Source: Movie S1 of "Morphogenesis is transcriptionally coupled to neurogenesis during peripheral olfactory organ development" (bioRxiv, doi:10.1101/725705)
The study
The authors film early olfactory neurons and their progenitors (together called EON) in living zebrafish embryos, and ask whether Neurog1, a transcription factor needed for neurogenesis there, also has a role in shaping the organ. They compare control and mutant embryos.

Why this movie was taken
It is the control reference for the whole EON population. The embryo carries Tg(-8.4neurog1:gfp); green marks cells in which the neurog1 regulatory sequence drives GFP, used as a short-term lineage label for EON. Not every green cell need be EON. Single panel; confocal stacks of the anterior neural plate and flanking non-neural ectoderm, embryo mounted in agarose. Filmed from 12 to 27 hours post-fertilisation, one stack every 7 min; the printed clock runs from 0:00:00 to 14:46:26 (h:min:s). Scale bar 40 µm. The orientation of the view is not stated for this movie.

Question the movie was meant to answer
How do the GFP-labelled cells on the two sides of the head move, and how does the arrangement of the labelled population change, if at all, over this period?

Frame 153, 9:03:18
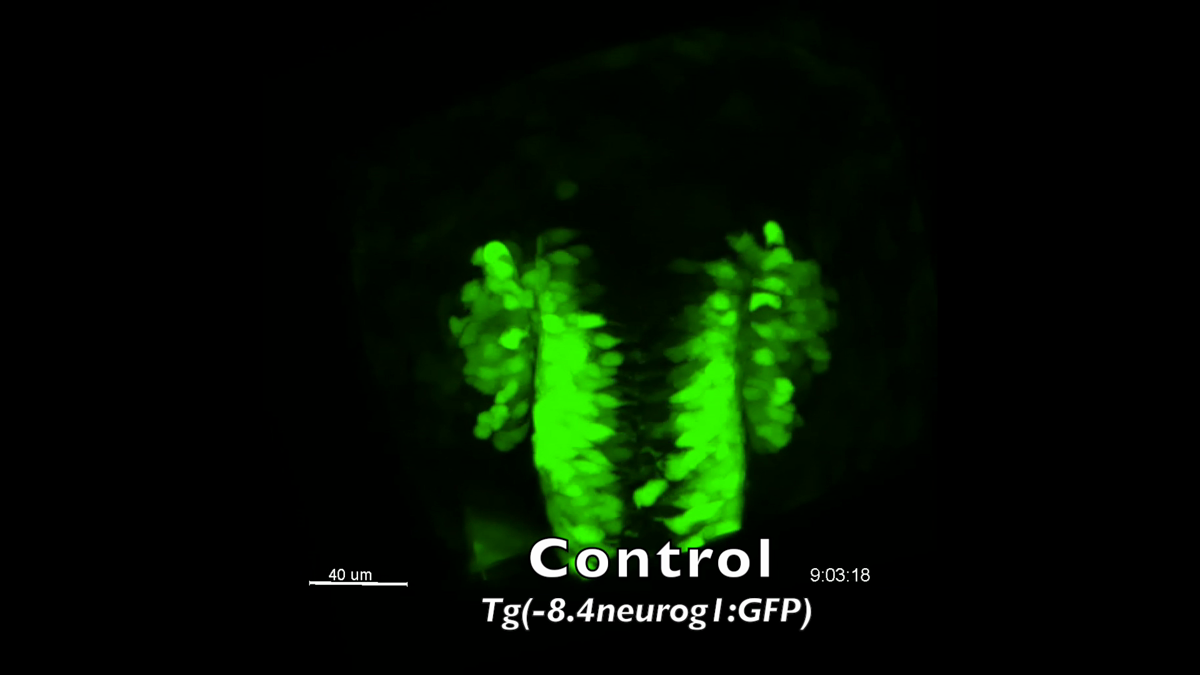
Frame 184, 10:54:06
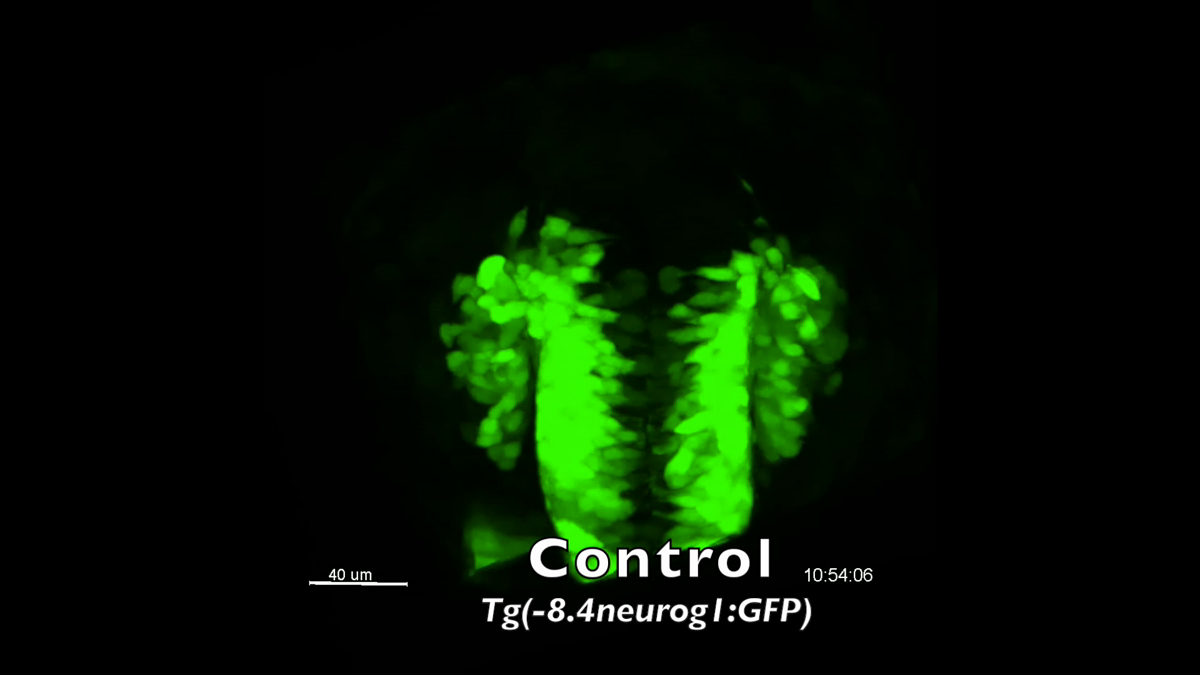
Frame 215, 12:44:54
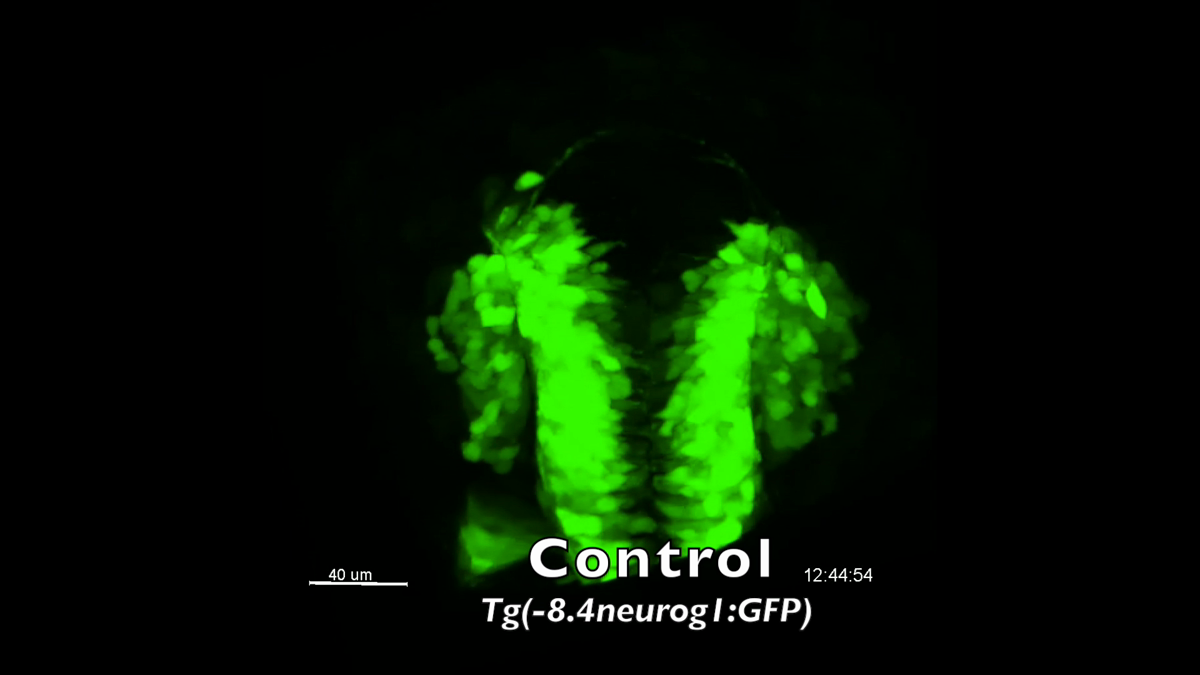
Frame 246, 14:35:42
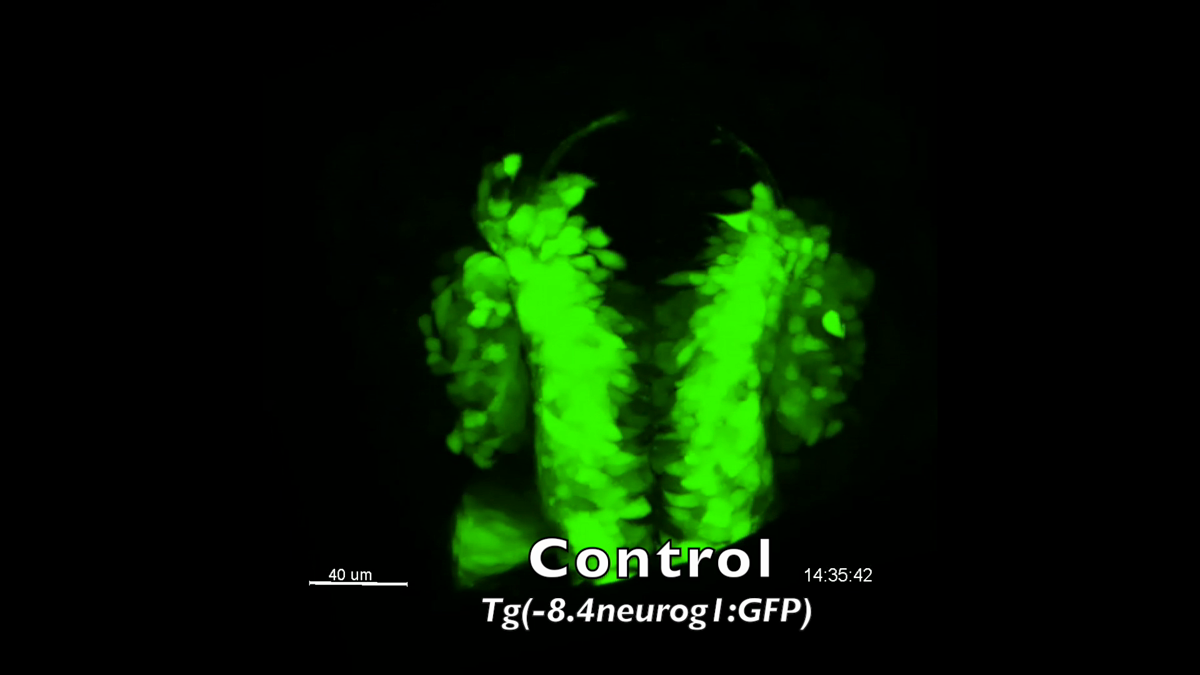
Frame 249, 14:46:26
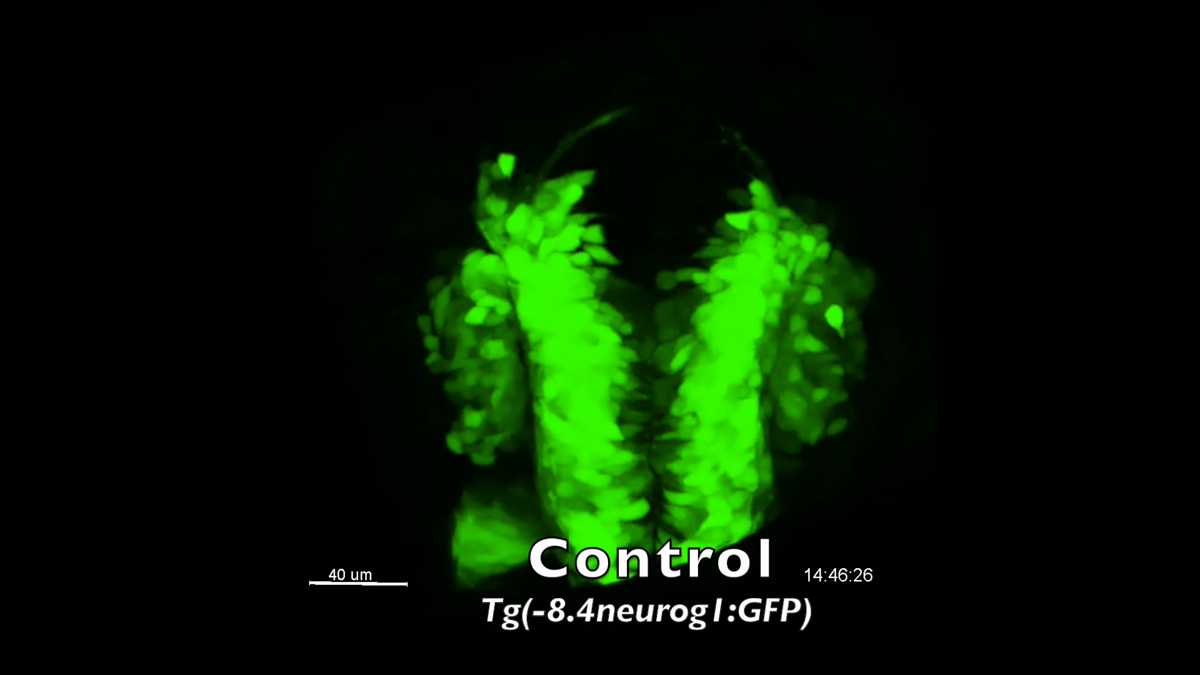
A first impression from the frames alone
One right-side pioneer reaches across first, then the left side thickens while the middle of the arc fades. Frames show a bright tip leaving the right side, following a curve and crossing the midline near frames 199-201. It meets a fainter left thread by about frame 209. The left limb then thickens to the last frame, the right stays thin and the middle dims. Inference: a single growth cone may lay a scaffold that left followers use, or the first axon may partly retract after contact. Forebrain commissural pioneers at about this age are established; this left-right order and the fading are not explained. Fading could also come from axons leaving the imaged depth.

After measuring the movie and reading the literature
One axon crosses the forebrain front first
In one living zebrafish embryo, a nerve fibre from one side of the head crosses the front of the forebrain in about an hour before any fibre visible from the other side does, its trail then fades from view at the middle, and the fibres on the far side later brighten.

The first fibre across the front of this embryo's forebrain is easy to follow. A bright tip leaves the right-hand tip of the labelled tissue at about frame 163-175, runs along a smooth arc, passes the midline at about frame 200-203 and reaches a short left-hand thread at 206-209. It covers 60 µm in 61 minutes, with no slowing at the midline in projection. The left limb then dips and, from about frame 228, brightens: about 10 grey levels at frame 220, 37 at frame 249 with the encroaching cell mass left out, while the right limb stays at 8-16. The order the first reader described is there in this embryo.

The cause is untested. No movie removes the first axon, labels it alone or gives depth. That left fibres use it as a scaffold is inference, and three facts weaken it: a left thread existed before contact, brightening came over an hour later, and the full sequence is seen in 1 of 5 independent embryos.

The fading needs restating. Nothing thick was lost. Once the tip had passed, the middle shaft stood two or three levels above background and reached it by frame 217. The visible left front then wanders between x 604 and x 633 for two hours and ends about 6 µm short of the midline. I favour a single thin axon at the detection limit in shifting tissue. Against this, haze in the middle does not fall, nuclei still project over the arc and the stack is 180 µm deep. Retraction stays possible: the right limb is beaded and branched and sends a side process inward. So does a stall beside the midline.

In other embryos a right process also leads in the cxcr4b mutant S5, where it reaches the left cells and a faint shaft stays visible, and in the rescue embryo S7, where it reaches about the middle and later breaks into pieces. The second control, S8, is ambiguous but ends with a gap and a brighter left limb. In the neurog1 mutant S2 a left cell extends first, on a straighter path. Right leads in 3 of 5; full crossing is seen in 2 of 5. S3 is the same embryo as S1. A fixed leading side cannot be claimed.

The text, supplement and figures I read (1, 2, 4, S1, S2) do not describe this arc; Figure 3 and S3-S7 were not opened. Commissure onset at about 24 hpf is established (PMC6372587), and single-pioneer crossing is known in the spinal cord (PMC3507651). This is a clear example of a known process. The next step is to trace the middle segment in the original stack from frame 205 onward.

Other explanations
1. Partial retraction or breakage of the first axon after contact, about 0.25 for the fading. For: right-side beads, branches, inward side process at f211-239; isolated middle pieces in S7 at f68-72. Against: no retreating end seen in S1; S5 keeps its shaft.
2. Left fibres really stall beside the midline, about 0.25, can coexist with depth loss. For: visible front stays at x 604-633 for two hours. Against: depth loss gives the same abrupt end.
3. Left and right grow independently and the order is only a head start, about 0.3. For: the left thread exists before contact. Against: it hardly advanced until then.
4. Fixed laterality, about 0.1. Right leads 3 of 5, S8 ambiguous, S2 left first; mixed genotypes, only 1 of 2 controls clear.
5. The first process belongs to an olfactory placode neuron, about 0.15. Cell body not traceable in the saturated base; in S5 EON lie next to the arc.
6. Noise, compression or a moving cell: rejected for S1; the tip trails a shaft and the inner control band shows no such track.

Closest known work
Nearest opened: PMC6372587 (keyword passages): DRC and VRC neurons start axons at 24 hpf and form the anterior and postoptic commissures by 36 hpf. Same place and age; fixed tissue, no order of the sides in the passages read. Left as new: only the live order and speed in one embryo.
PMC3507651 (keyword passages): CoPA, a single pioneer commissural neuron per hemisegment in zebrafish spinal cord, separated in time from followers. Same principle, different region.
From memory, not found in my searches and not opened: Bak and Fraser 2003 (Development), live zebrafish forebrain commissure, leaders slow at the midline, followers do not, contralateral leaders change along the opposite leader. If recalled rightly it covers this event closely; what differs is no slowing in projection here.
Seen in search, not opened: PMC8248161, PMC5407822.

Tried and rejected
Frame repeats: real, they lower time resolution only. Global bleaching or scaling: middle haze steady while left limb rises. Inner control band: no crossing track, but it does find the real side process near f223-240. H2B-RFP in S3 as a depth test: nuclei project over the arc to the end, so no evidence of exit, and a projection cannot give depth. Left-front reading at f209 (x 623, y 97) is off the arc and was dropped as noise. Fixed right-first laterality: not supported at this n. Column kymographs of S7 and S8 too crowded to time crossing.

